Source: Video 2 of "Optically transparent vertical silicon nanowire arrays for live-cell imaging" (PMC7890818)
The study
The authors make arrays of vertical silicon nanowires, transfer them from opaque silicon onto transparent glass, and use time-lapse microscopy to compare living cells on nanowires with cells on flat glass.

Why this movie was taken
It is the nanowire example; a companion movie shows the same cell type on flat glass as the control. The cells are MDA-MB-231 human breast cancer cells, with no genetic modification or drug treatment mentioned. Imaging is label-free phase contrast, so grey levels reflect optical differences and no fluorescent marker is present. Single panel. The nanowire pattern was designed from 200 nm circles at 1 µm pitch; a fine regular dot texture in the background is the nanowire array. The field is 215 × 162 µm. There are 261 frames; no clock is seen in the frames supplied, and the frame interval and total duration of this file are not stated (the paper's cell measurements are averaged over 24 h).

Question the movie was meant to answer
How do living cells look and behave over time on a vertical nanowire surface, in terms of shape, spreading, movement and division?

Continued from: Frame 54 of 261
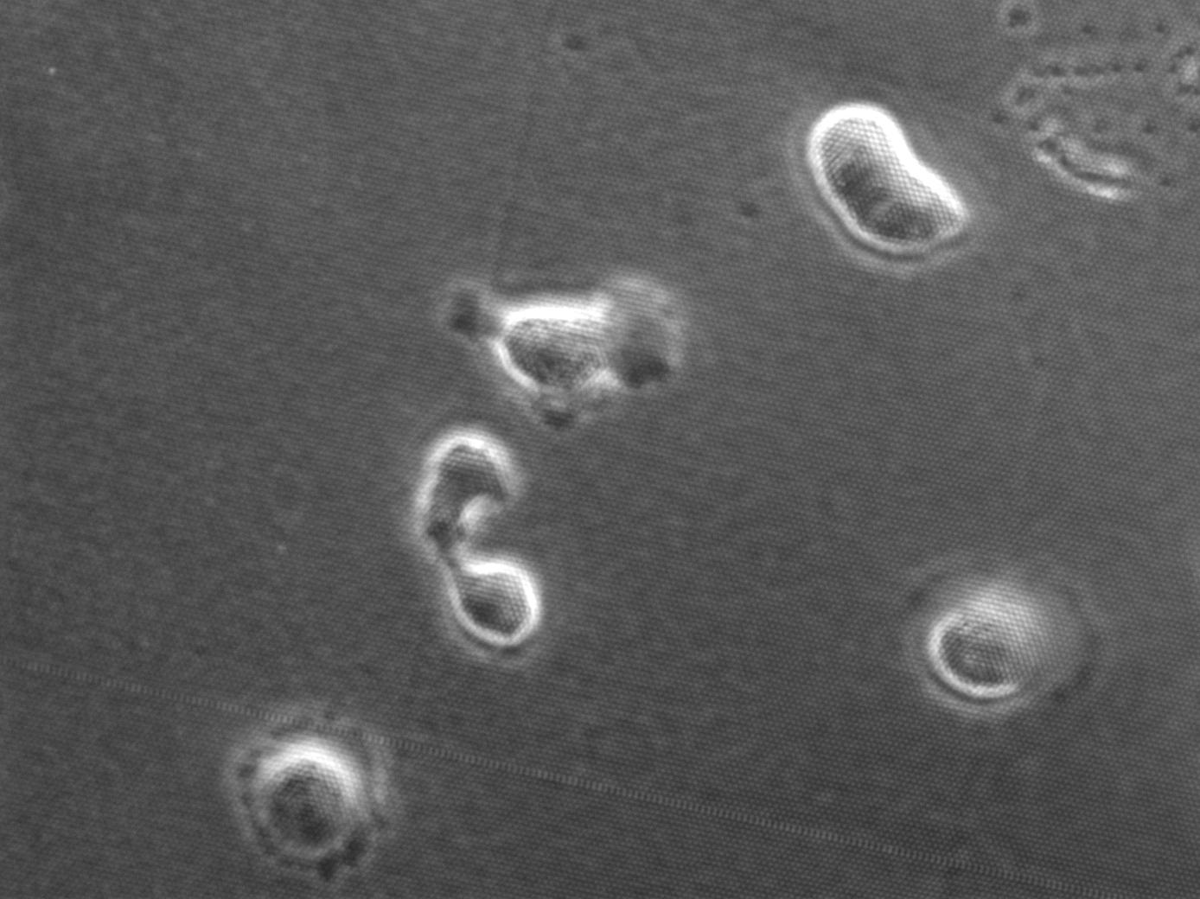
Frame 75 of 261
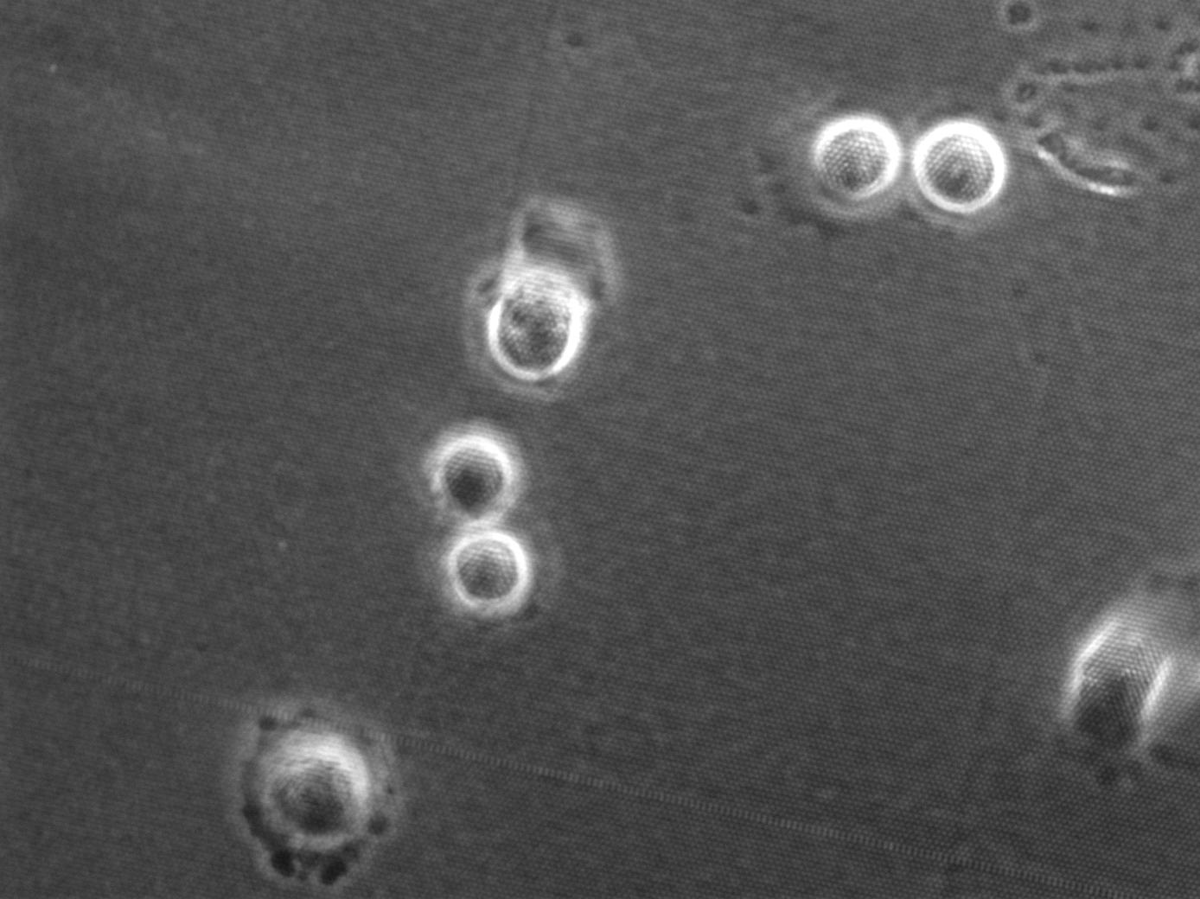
The nanowires now permit a second division: the upper-right cell's one-sided furrow closes into two daughters by the next frames, so its kidney shape was indeed cytokinesis and its preceding smooth sphere probably mitotic. In both sister pairs, the daughters are first angular and stretched, then round up to about 14–16 µm and stay side by side. They have probably relaxed after cytokinesis without gaining enough adhesion to spread; whether abscission is complete cannot be seen.

The lower-right cell instead stretches into a roughly 50 µm spindle, its lamella leading and a thin tail holding behind. The tail then retracts and the body turns and shortens about 25 µm further on, a second crawling cycle. Another cell has appeared ahead of it, so contact may have prompted the turn.

The central cell extends opposing veils, collapses to a sphere, then ruffles in changing directions with little travel, suggesting its polarity lacks firm anchorage. The lower-left cell keeps its knobbly fringe without widening, so its spreading is stalled.

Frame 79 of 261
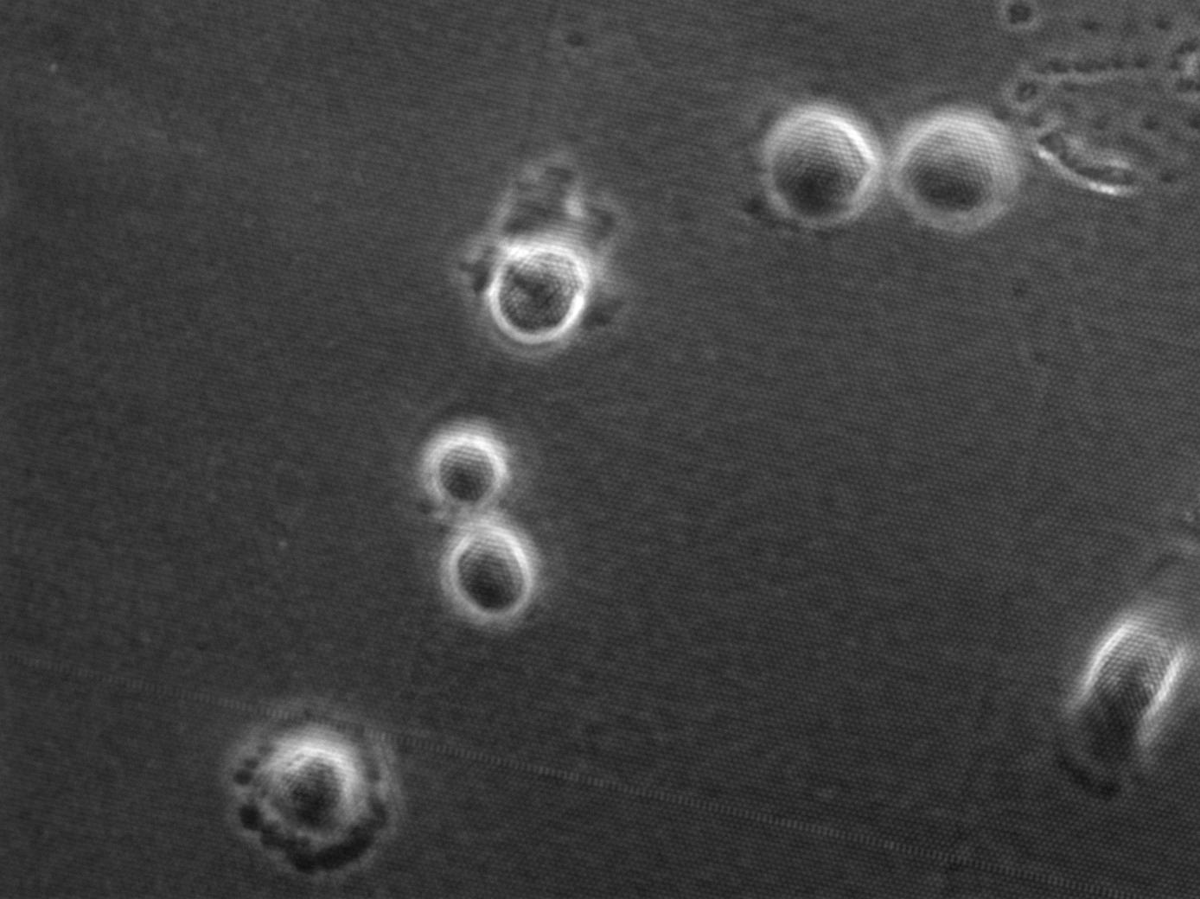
The upper-right daughters have begun re-spreading after division, and nearly in step. Both widen steadily from about 15 to 20 µm, the left one slightly ahead, while their halos dim, as expected of cells getting thinner. Neighbouring cells stay crisp, so focus alone is an unlikely cause, although slight lifting of the pair could look similar. Spreading probably reflects integrin adhesions re-forming as the mitotic cortex softens. Growth in volume would be too large to explain such a smooth widening so easily. The left daughter is flattened into a corner where it faces its sister, so they still constrain each other.

The central daughters lag: only the lower one enlarges a little and turns oval. The central cell's veil sweeps around its side, breaks into several lobes and re-forms at its original end, while the rounded body moves about 6 µm that way. Protrusion is thus yielding a little travel despite unstable polarity. The lower-left fringe thickens on one side without widening, and the lower-right cell narrows into a curved spindle.

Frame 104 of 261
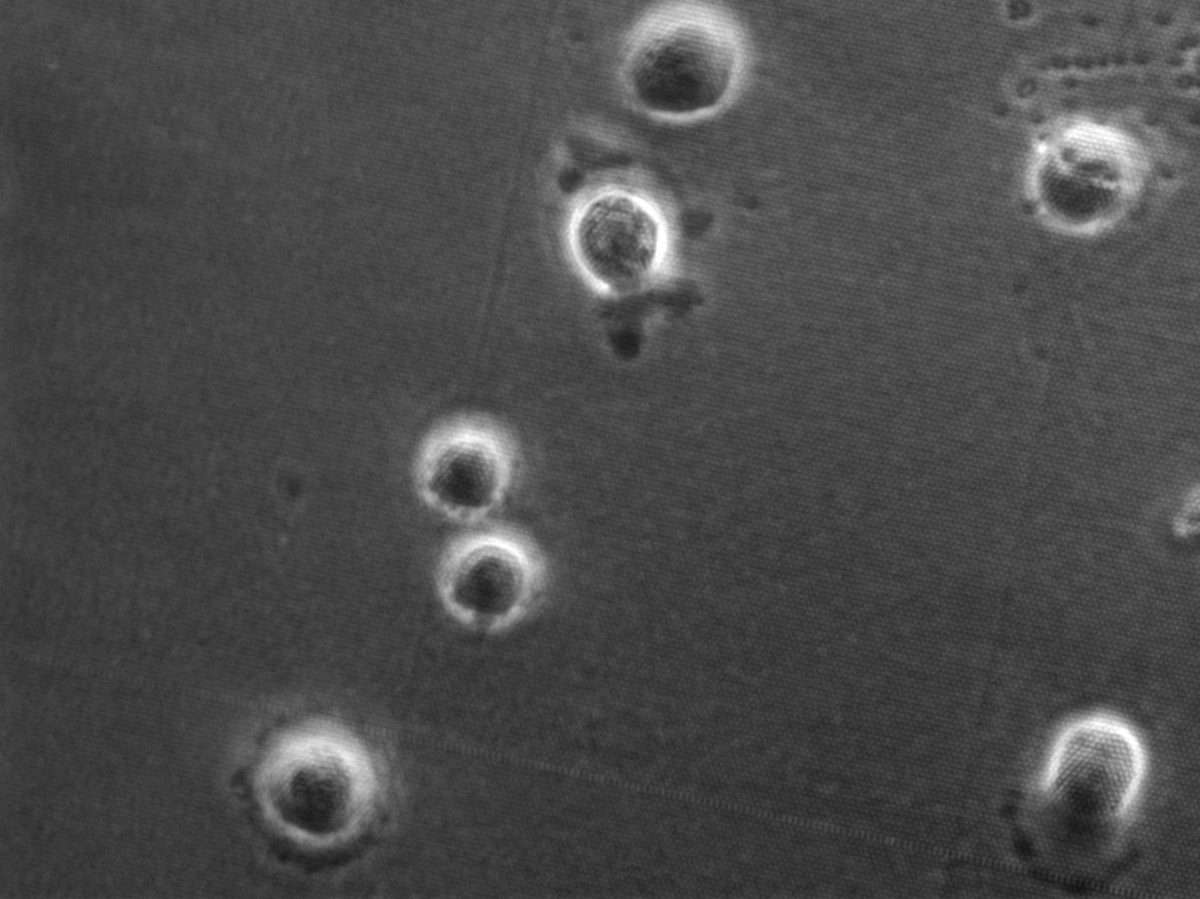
The upper-right daughters have become independent migrating cells: they move apart steadily, from about 25 to 75 µm between centres, with no strand visible between them, so abscission is probably complete. Because they travel in opposite directions while the lower-left cell stays put, flow cannot explain it. The left daughter stretches into an oval behind a faint veil, turns as it nears the central cell and loses its point, yet stays about 22 µm wide with a soft halo, so it keeps its new breadth after division. Its sister reaches the refractile remnant and overlaps it, climbing over or perhaps engulfing it, and becomes rather more compact and bright-rimmed.

The lower-right cell repeats its crawling cycle: its front creeps forward while the body stretches to about 70 µm, then the rear snaps in within a single frame step and the cell is only about 25 µm long. So abrupt a recoil is expected when contractile tension suddenly breaks rear adhesions.

The central cell travels about 17 µm while its lobes keep changing sides. The central sisters stay round, and the lower-left cell's fringe thins without spreading.

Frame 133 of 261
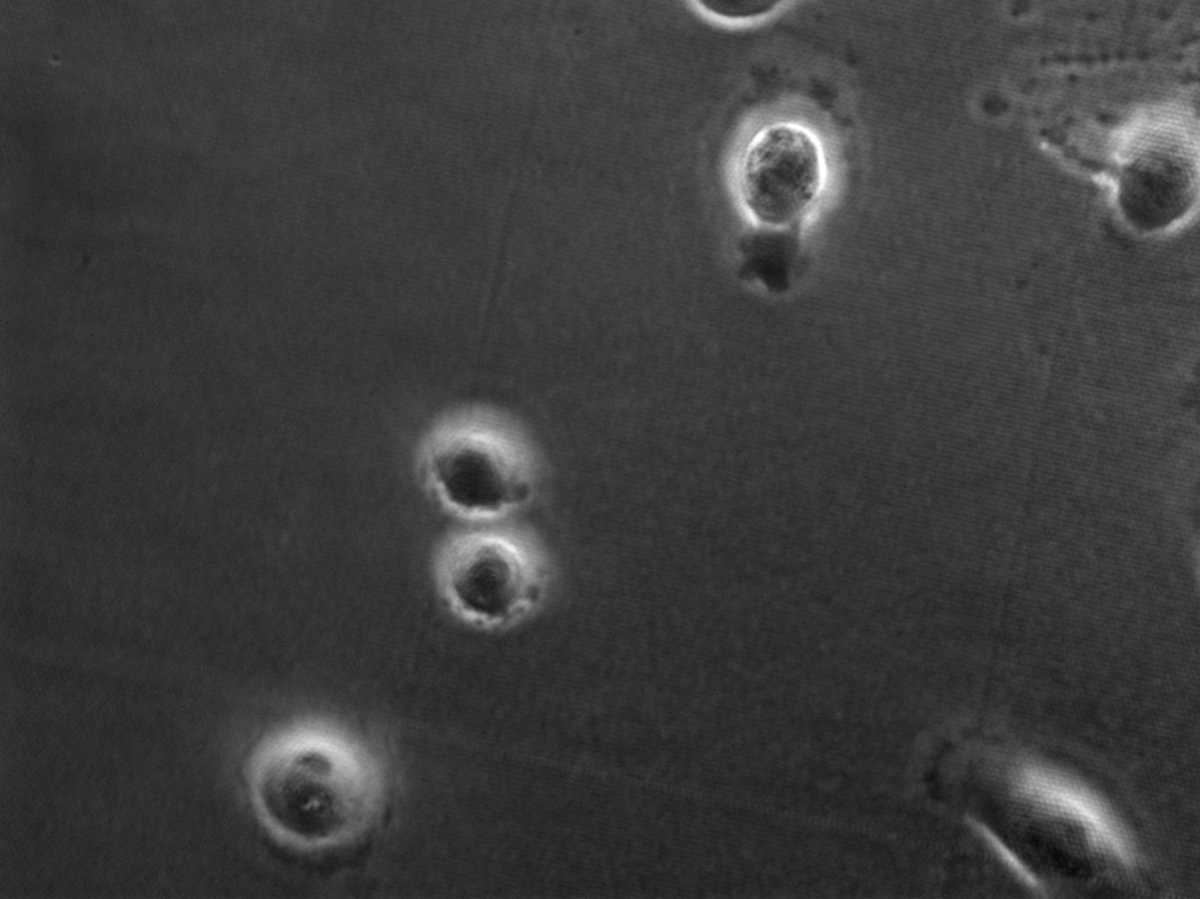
The central cell now manages a real crawling step, moving about 30 µm, roughly twice its previous interval's travel. A broad, ragged veil first spreads toward the upper-right daughter, the body then flows into it, and the veil withdraws, leaving an oval cell. The original foot disappears early. Several dark feet then line the trailing side of the veil, shrink to a stub by frame 131, and are replaced within a frame by a new foot under the rear. This suggests that the cell holds on through adhesions that are repeatedly lost and renewed, together strong enough to bear actomyosin traction for one step.

The upper-right daughter moves about 13 µm farther away and uncovers the old remnant again. The remnant's beaded end lies just where it did before the cell climbed over it, and a bright point joins its other part to the daughter's rear. The apparent tail is therefore probably the remnant itself, still gripped by the cell, not newly drawn membrane. Its sister glides mostly out of the field.

The lower-right cell rounds, then builds a new lamella roughly at right angles to its old axis and stretches to nearly 50 µm, so it repolarises between cycles. The central sisters stay in contact, gaining only small rim knobs; the lower-left cell's fringe fades, though softer focus may contribute. No cell divides.

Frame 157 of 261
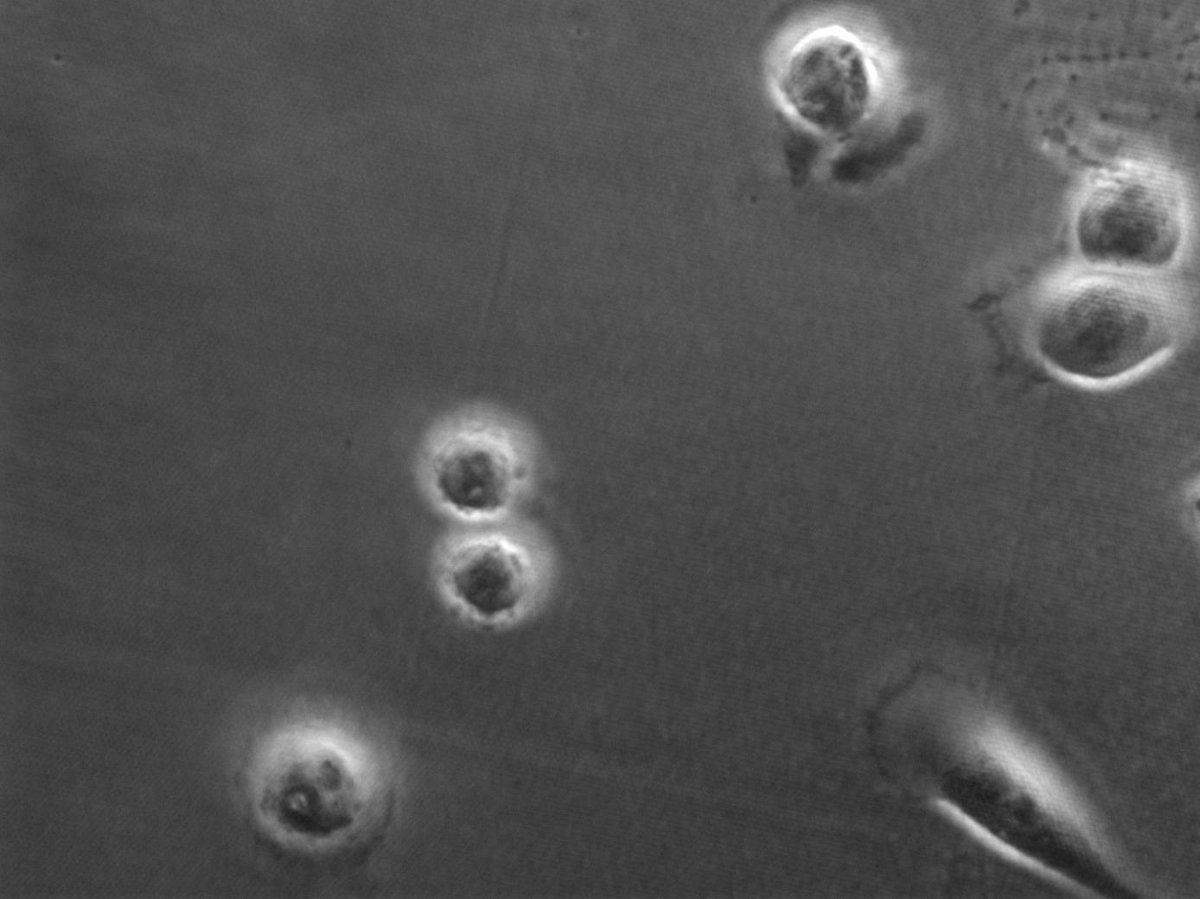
Two crawling cells converge on the nanowires, making a new pair by contact rather than division. A newcomer enters behind a ragged lamella, then its body travels toward the upper-right daughter, about 13 µm over the last eight frames. The daughter meanwhile extends a dark protrusion toward it and moves about 10 µm the same way. Once they touch, that protrusion disappears, both cells widen along a flattened interface, and the bright point joining the daughter to the old remnant is lost. The remnant's beaded end stays where it was, so the daughter has let go of it rather than shed new material. Contact probably suppressed the protrusion while rear tension freed the cell. This line lacks classical cadherins (PMC2656544), so pressing together may explain the flat interface.

The lower-right cell is in a sustained stretch: its broad lamella advances about 15 µm while its rear narrows into a tail.

The central cell first advances about 20 µm, but the foot it had just renewed vanishes early and new lobes appear on successive sides, so its adhesions are still short-lived. The central sisters and lower-left cell remain round.

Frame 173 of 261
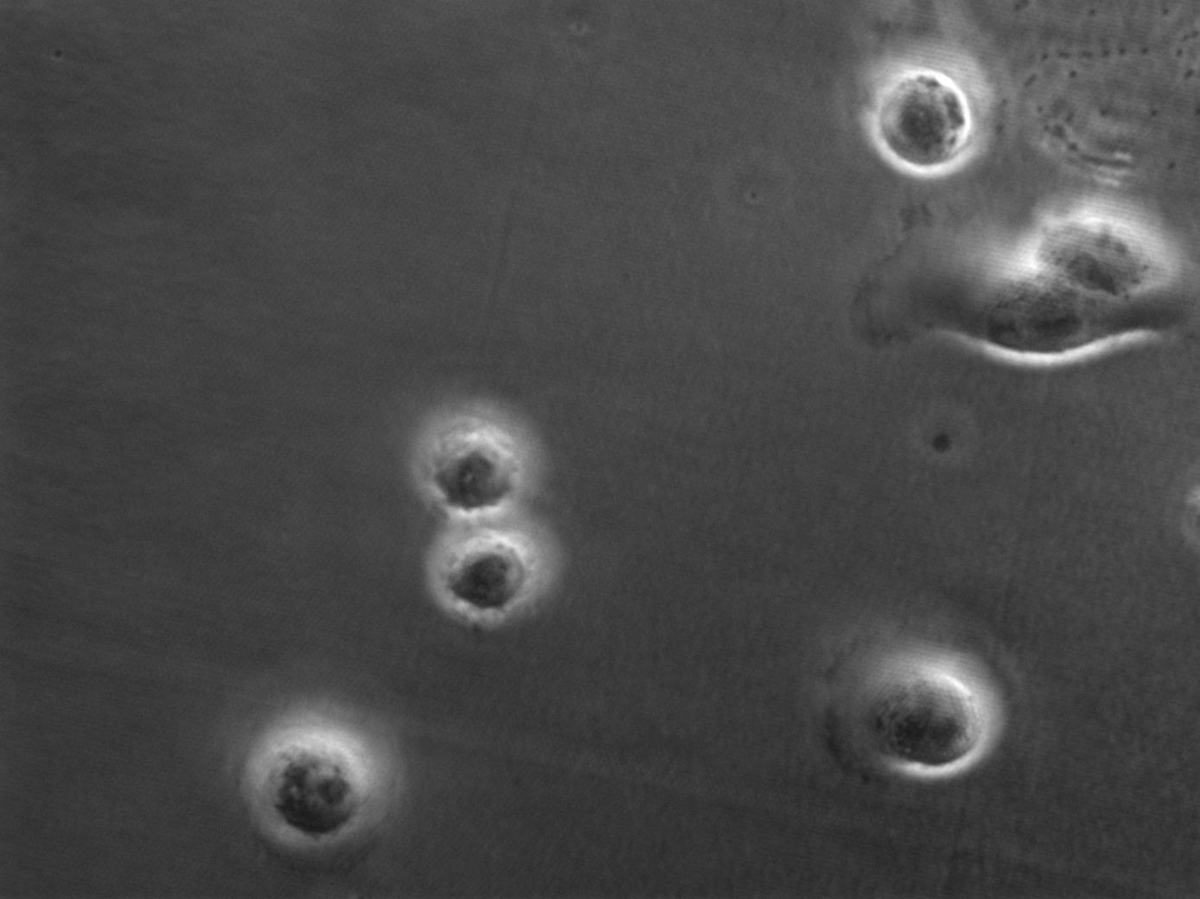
The lower cell of the contact pair, probably the newcomer, turns its ragged edge into a broad lamella directed away from its partner. The lamella's edge advances about 20 µm, the body follows by about 10 µm and a dark tail trails behind, so the cell is now roughly 60 µm long and crawling. Its partner moves the same way, and their flat interface gives way to overlap. Touching did not separate them, but whether the partner crawls or is pulled along is unclear.

The lower-right cell holds its stretch, then snaps in its rear within a single frame step, its centre jumping about 13 µm forward. It rounds up, then rebuilds a lamella on the same side, so here polarity survives recoil, unlike the right-angle turn at frame 133.

The central cell travels about 18 µm toward the pair while its lobes shift sides. Its ragged foot nearly meets the new lamella, then the cell becomes smooth and round. Contact repulsion is possible, but it has collapsed before without contact. The central sisters and lower-left cell remain round.

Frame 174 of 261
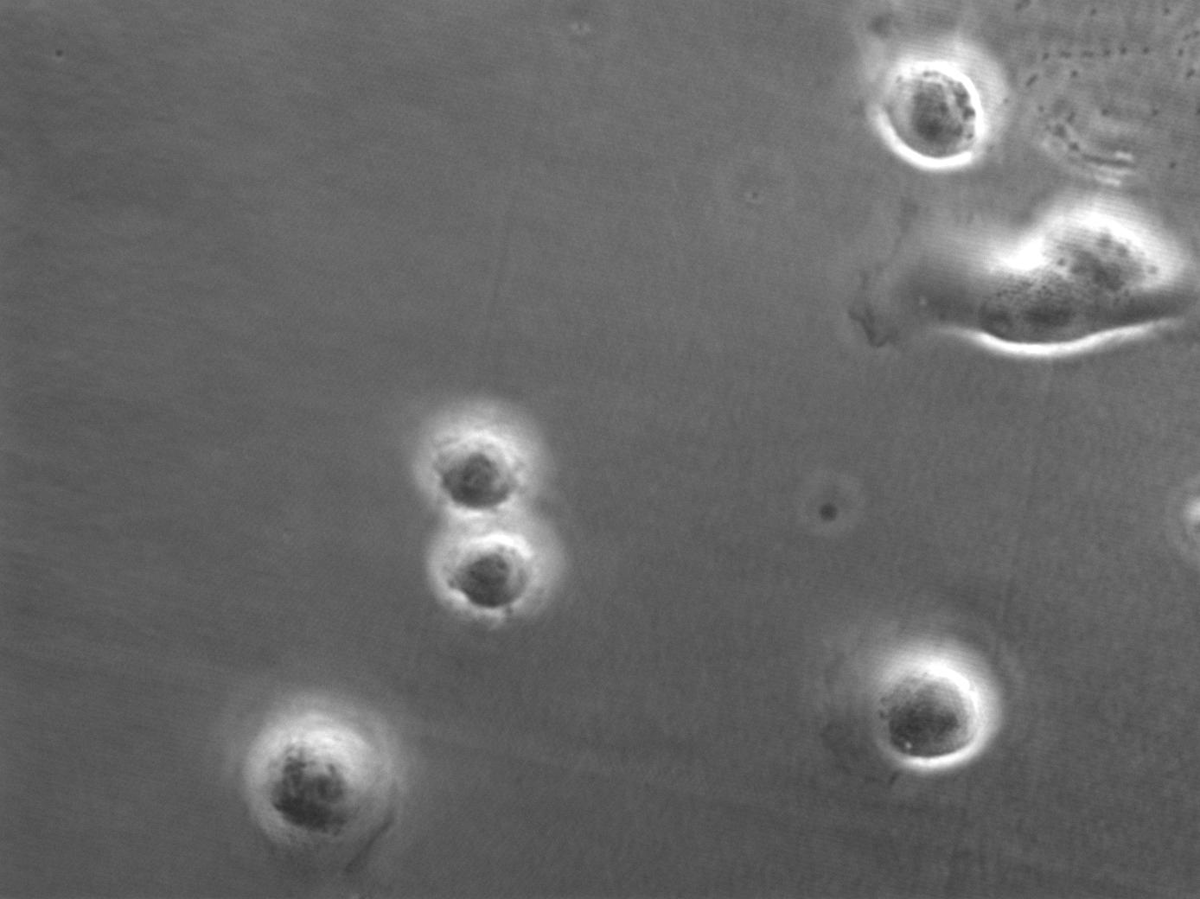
Over this single frame step the population is nearly static, and the changes are in thin protrusions more than in cell bodies. The contact pair's lower cell has a lamella that stops gaining ground: its tip stays put but sharpens into a dark, folded edge, probably a ruffle where actin still polymerises without new adhesion. Its partner remains overlapped, so the two are still not separating.

The central cell shifts only about 2 µm, away from that lamella, while a small dark protrusion appears on its far side and the ragged material between them fades. That slightly favours contact repulsion, but its lobes have changed sides before without contact. The lower-right cell rounds further as its lamella fades, so the rebuilt front I described at frame 173 may not be firmly attached.

The lower-left cell shows a faint curved edge beside it, perhaps a thin veil, though a focus or brightness change could have revealed it. The central sisters remain round.

